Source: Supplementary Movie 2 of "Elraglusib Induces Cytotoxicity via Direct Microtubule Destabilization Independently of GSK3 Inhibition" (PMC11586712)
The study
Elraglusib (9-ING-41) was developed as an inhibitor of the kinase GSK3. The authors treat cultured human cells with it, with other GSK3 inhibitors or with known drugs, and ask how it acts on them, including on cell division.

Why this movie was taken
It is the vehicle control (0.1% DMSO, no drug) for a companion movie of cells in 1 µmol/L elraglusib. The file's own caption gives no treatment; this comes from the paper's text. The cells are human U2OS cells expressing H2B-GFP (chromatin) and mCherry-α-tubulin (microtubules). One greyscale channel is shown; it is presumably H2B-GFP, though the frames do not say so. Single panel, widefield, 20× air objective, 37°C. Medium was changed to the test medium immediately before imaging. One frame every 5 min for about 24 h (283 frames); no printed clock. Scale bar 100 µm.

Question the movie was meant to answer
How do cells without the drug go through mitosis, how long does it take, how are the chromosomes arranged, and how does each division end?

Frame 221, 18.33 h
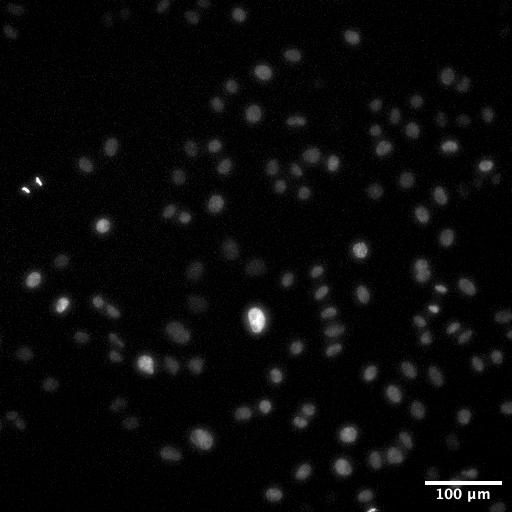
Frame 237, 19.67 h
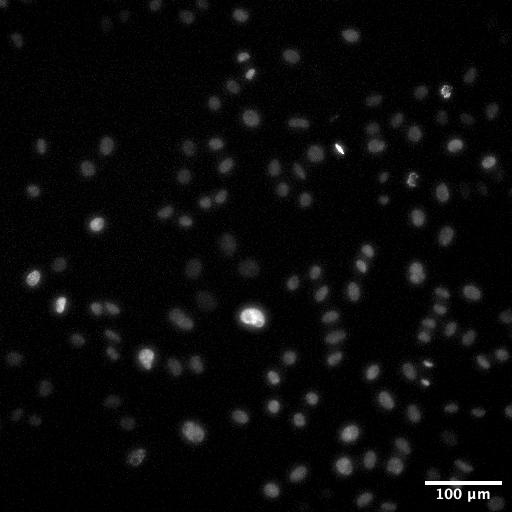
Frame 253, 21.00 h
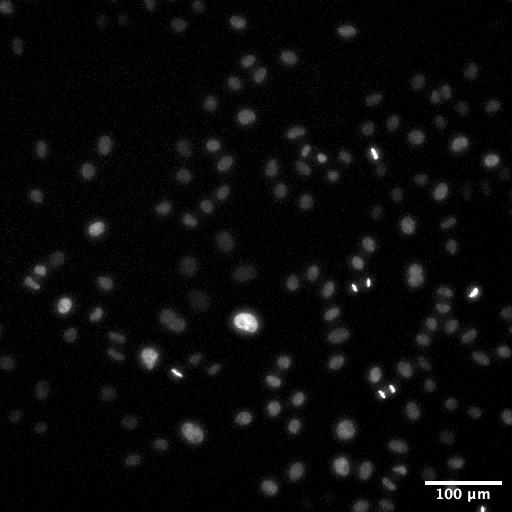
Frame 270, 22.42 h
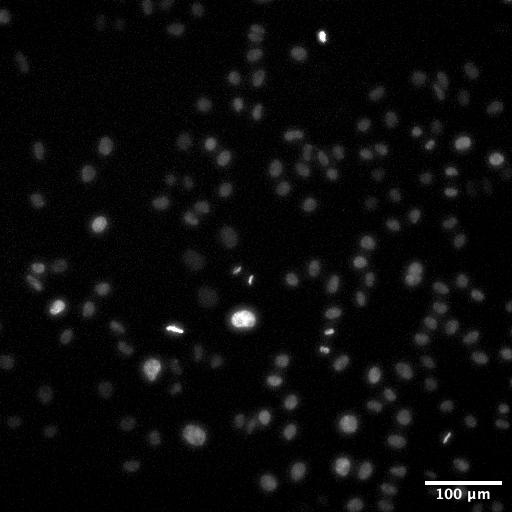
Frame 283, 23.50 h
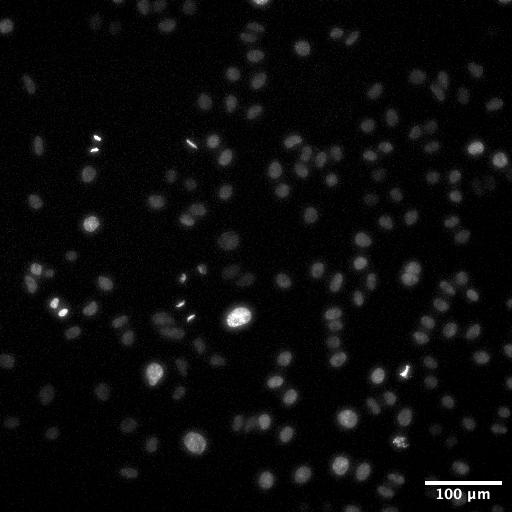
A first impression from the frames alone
Two nuclei drift almost 50 µm apart, then snap together within minutes at mitotic entry and share one plate. Seen in frames: the sister nuclei touch at 21.42 h, lie up to about 48 µm apart at 22.08 h, are granular and in contact by about 22.17 h, form one 23 µm plate by 22.42 h and split in two by 22.58 h. Closing tens of µm in 5-10 min is much faster than the slow gliding of nuclei elsewhere in the field. Established: cells lose adhesions and round up at mitotic entry, and dynein links prophase nuclei to centrosomes. Inference: the two nuclei may sit in a stretched cell, or in two cell bodies joined by a wide or unresolved bridge, and rounding may pull them into one chamber. In that case cytokinesis could be undone about 20 h later, at the next mitosis, rather than only by early furrow regression. The notes record the event but not the speed of the return or what it implies.

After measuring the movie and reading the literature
Paired nuclei part, then reunite to divide
In an untreated cancer-cell culture, two sister nuclei that had lain together for about 15 hours moved almost 50 micrometres apart in 20 minutes, then came back together within 5 minutes and divided as one; single nuclei in the same movie make equally fast moves when they enter division.

The decisive tests cannot be run: no membrane, midbody or tubulin channel is supplied. What follows on cause is inference from chromatin in one cell.

The event itself is real. Two dim nuclei beside the giant bright nucleus touch until frame 262 (21.75 h). They are 27, 39 and 48 µm apart at frames 264-266, back in contact and granular at 267 (22.17 h), form one plate at 268 and split at 271-272. Drift and repeated frames do not explain it, and signal is conserved through parting and return.

The nuclei are sisters from one division at 2.75 h. They parted to 38 µm, returned to 16 µm by about 6 h and stayed 12-21 µm apart for 15 h. This suggests a cytokinesis that failed late, leaving a binucleate cell.

The first reader thought the return remarkable because interphase nuclei glide slowly. The fair comparison is other nuclei entering mitosis. Of 67 single-nucleus entries, 12 jumped at least 20 µm in one interval and 6 at least the 28.0 µm of the moving nucleus here. The 14 largest tracks were checked by eye. Most nuclei, 55 of 67, did not jump that far, so this is a common event, not a rule. It shows that the speed alone needs neither two cell bodies nor a bridge. Rounding is the likely cause but was not seen.

I first thought the parting was faster than any single nucleus moves before mitosis. That was wrong: my filter had removed fast movers. One of 67 travelled 20.5 µm in 20 min, against 20.1 for the left nucleus. What remains without a match is the pair parting as such, in 1 of 2 binucleate cells; the other kept its nuclei together. There is no general rise in travel before mitosis (P=0.12) and no general recoil (16 of 33). The drug movie showed no repeat among 60 candidates, a weak test. Plate brightness against the mother cell was inconclusive.

The paper uses the movie as a control. Figure 2 shows duration, stills and fate, and neither it nor the passages read mention the event. The nearest opened paper follows binucleate cells into shared mitoses; late-G2 nuclear motors are known in U2OS. Only the part-and-rejoin sequence in one cell is left as new.

I judge an ordinary binucleate cell gathered at mitotic entry about 80% likely, and late reversal of cytokinesis about 12%. Interest is low to modest.

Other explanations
1) Two cell bodies joined by a surviving bridge that merge when both round up, reversing cytokinesis about 19.5 h after it began (first reader; about 12%). For: true sisters; 48 µm apart one frame before contact. Against: 15 h of overlap; the speed needs no bridge. Line signal between the nuclei is 6.9-9.2 grey levels at f265 but 4.3-4.9 at f266, near background, so uninformative. Untestable here. 2) Separate cells fusing at mitosis (about 3%): no direct evidence; 15 h of overlap argues against. 3) Identity swap or overlap in projection (about 3%): continuous tracks, conserved signal and one plate argue against. 4) Stage drift, skipped frames or focus (under 2%): a check shows no drift or duplicates; a neighbouring cell goes normally from prophase to anaphase over the same frames.

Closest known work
Nearest opened: PMC3208627 (by keyword). Same: live imaging of binucleate cells entering a common mitosis (86-94%), with bipolar divisions shown. Differs: binucleation made by cytochalasin; the passages read do not report distance between nuclei. PMC2850381 (opened): in U2OS and HeLa, dynein and kinesin-1 at nuclear pores position nucleus and centrosomes in late G2. Differs: movement described in motor-depleted cells, slower. PMC8014196 (opened): review of rounding and adhesion loss at mitotic entry. PMC4718638 (opened): bridges can delay abscission or cause furrow regression and binucleate cells. PMC4910772 (opened): fibre-induced binucleation. PMC9106588 (not opened, abstract): adhesion disassembly is needed for rounding. Left as new: only the sequence of parting and rejoining in one binucleate pair, n=1. No paper found for it; searches cover titles and abstracts only.

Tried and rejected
Drift or repeats (none). Unique snap speed (rejected: 6 of 67 single nuclei match or exceed 28.0 µm). Unique outward speed, claimed in my first draft (rejected: 1 of 67 at 20.5 µm). General excursion then recoil (rejected: P=0.12; 16 of 33 opposed). Bridge signal (uninformative). Plate against mother signal (about 29,600 against 19,100-24,300, not a clear doubling; bleaching and saturation uncontrolled, so it does not support binucleate ploidy). More binucleate cells: the giant cell at frames 78-96 stayed in contact but was not in mitosis; a lobed bright cell entered as one mass; a lobed nucleus at frame 209 was a single nucleus beside another dividing cell. None adds a case.

